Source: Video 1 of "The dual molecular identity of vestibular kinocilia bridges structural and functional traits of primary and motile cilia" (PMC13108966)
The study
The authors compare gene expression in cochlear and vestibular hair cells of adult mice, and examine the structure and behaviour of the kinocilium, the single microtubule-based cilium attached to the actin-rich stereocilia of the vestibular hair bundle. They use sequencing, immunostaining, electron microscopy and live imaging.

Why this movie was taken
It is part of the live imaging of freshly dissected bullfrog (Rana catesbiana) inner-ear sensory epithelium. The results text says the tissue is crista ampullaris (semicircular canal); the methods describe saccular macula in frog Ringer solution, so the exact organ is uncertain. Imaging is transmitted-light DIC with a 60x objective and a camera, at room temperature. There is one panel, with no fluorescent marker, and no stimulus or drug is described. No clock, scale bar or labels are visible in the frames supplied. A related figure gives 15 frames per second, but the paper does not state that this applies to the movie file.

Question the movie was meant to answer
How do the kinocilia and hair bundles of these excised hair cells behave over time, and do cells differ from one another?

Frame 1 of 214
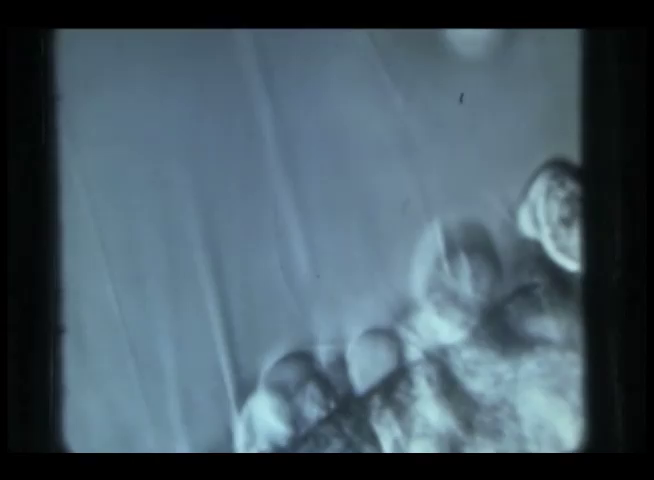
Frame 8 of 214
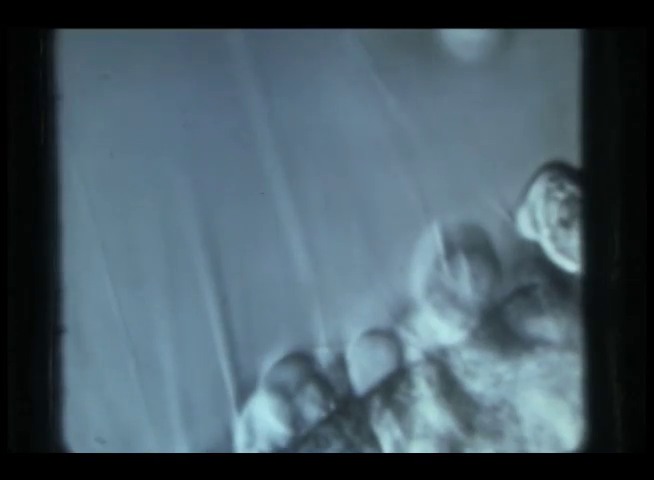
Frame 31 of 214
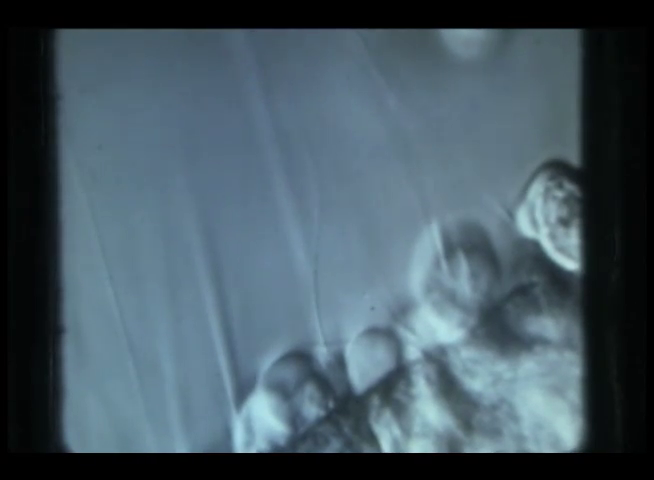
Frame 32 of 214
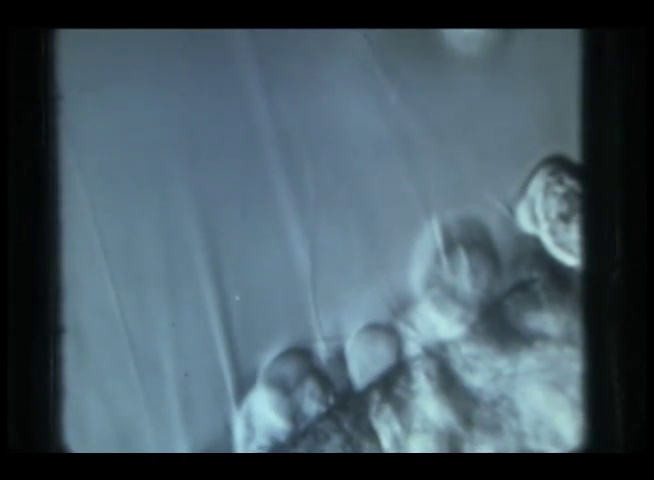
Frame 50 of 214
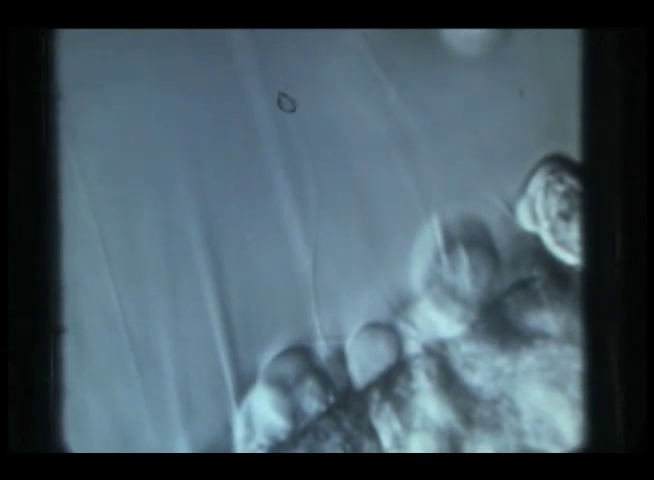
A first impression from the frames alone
One hair cell's kinocilium beats spontaneously like a flagellum while its neighbours stay quiet. Seen: one shaft repeats ten large excursions with no described stimulus. It is near upright at 31, 50, 67, 134, 172, 192 and 214, and bowed at 80, 104, 122, 142, 183 and 204. The other long processes keep their lines. Known: the kinocilium is usually treated as a passive coupler, and spontaneous frog bundle oscillations are far smaller than this. Inference: the axoneme of this adult hair cell is probably motile, and motility is cell-specific, stage-specific or state-dependent. Damage-induced activation of a normally quiet axoneme is also possible.

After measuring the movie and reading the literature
A beating hair-cell kinocilium, already reported by authors
One shaft in a frog balance-organ preparation waves like a flagellum with bends running from base to tip, which is what the source paper made the movie to show; one neighbouring shaft, not noticed by the first reader, sways in time with it but in the opposite direction.

What cannot be tested comes first: no dynein or transduction blocker was applied to frog tissue and no marker identifies the cell, so the motor, the cell and the trigger are inferred.

What is seen is clear. One of seven long processes scored, a thin shaft rooted between two swollen domes, beats throughout Video 1. With 43 duplicated frames removed, 171 images remain, and the sweep recurs in all ten full intervals, each 16.25 +/- 2.49 unique frames. The leftward sweep is slow; the return is quick and mostly out of focus. The bend reaches its left extreme later at greater height. This is very clean in Video 2 but noisy in Video 1, where the two rows nearest the base break the order. Printed film edges are still and tissue motion is not tied to the beat. An active axoneme is the best account, about 0.92.

The quiet-neighbours half needs narrowing. Four of the six other processes are essentially still and one, the blurred band, is unclear because the beating shaft overlaps it. But the upper right-hand shaft sways several pixels in step with the irregular beat. Two trackers agree, without a focus change in Video 1, and a similarly placed shaft does this in Video 2. Significance is modest, since regular beats make the null wide. It moves opposite to the beater's visible stroke in both movies, which speaks against simple drag. Coupling through fluid or matrix remains likeliest; contact by the unseen tip, or a weak beat of its own, is not excluded.

The beat is the source paper's own result: flagella-like kinociliary motility in about 1-5% of crista hair cells, shown in Videos 1 and 2 and Figure 7B. Its discussion already weighs innate subset motility, stress-activated latent motility and tissue deterioration, citing earlier frog and eel reports, and an eLife Insight repeats the point. The first reader rediscovered the movie's purpose. Cell-specific motility cannot be judged from one or two cells.

Two cautions. The stated 5-10 Hz cannot be recovered: at an assumed 24 unique frames per second Video 1 beats at 1.5 Hz and Video 2 at 2.3-2.8 Hz, and 5-10 Hz would need at least 81 frames per second in Video 1, whereas Figure 7B states 15. And the two videos look alike in layout and may show one cell, though registration did not settle it. The only thing not found in the paper's text is the neighbour's sway, a modest mechanical point.

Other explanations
(1) Transduction-driven bundle oscillation wagging a passive kinocilium. For: a base-driven passive filament also lags toward its tip; no blocker used in frog. Against: large bending along the shaft while nearby tissue stays still. About 0.04. (2) Active cilium of a non-hair cell: for, no distinct stereocilia seen at the root; against, kinocilium-like length and the authors' identification. About 0.08, overlapping with 'active axonemal beat'. (3) Attached debris: about 0.02; fixed root and regular wave speak against it. (4) Stage or film motion: <0.01.
Neighbour sway: (a) mechanical coupling through fluid or remnant matrix, about 0.55. For: follows irregular beats, lower part nearly still (0.17 px, p=0.44). Against: it moves opposite to the beater's visible stroke in both movies, which simple same-direction drag does not predict. (b) its own weak beat, phase-locked, about 0.15. (c) focus, overlap or contact by the out-of-focus distal part of the beating shaft, about 0.3.

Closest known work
Nearest: PMC13108966 (opened), the source, same movie and claim; what is left as new is only the per-movie beat timing and the opposite-direction neighbour sway. PMC12190475 (opened, passages): its preprint, same videos, about 10 Hz. PMC13143272 (opened): eLife Insight 'Are kinocilia motile?', same result. PMC3555896 (opened): zebrafish otic vesicle abstract; kinocilia immotile, few motile cilia; differs in species and stage. PMC4634766 (search listing only): synchronisation of bead-coupled hair bundles. Flock 1977 and Ruesch & Thurm 1990 not opened; known through the source's citations.

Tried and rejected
Strip autocorrelation gave spurious peaks near lag 29-31 in empty strips; replaced by displacement fits with shuffled-period null and common-mode removal. Because beats are near-regular the null is wide: right-shaft amplitudes of 1.7-1.9 px stand only slightly above their 95% null of 1.46-1.66 px, and one ridge row gives p=0.051; p values are uncorrected for several regions. The ridge tracker is meaningless in empty strips (apparent 0.9-3.4 px, not significant, p down to 0.054, SD 5-14 px) and is trusted only on visible ridges. Thick-band deflection not relied on. Registration of the two movies inconclusive. True frequency not measurable.

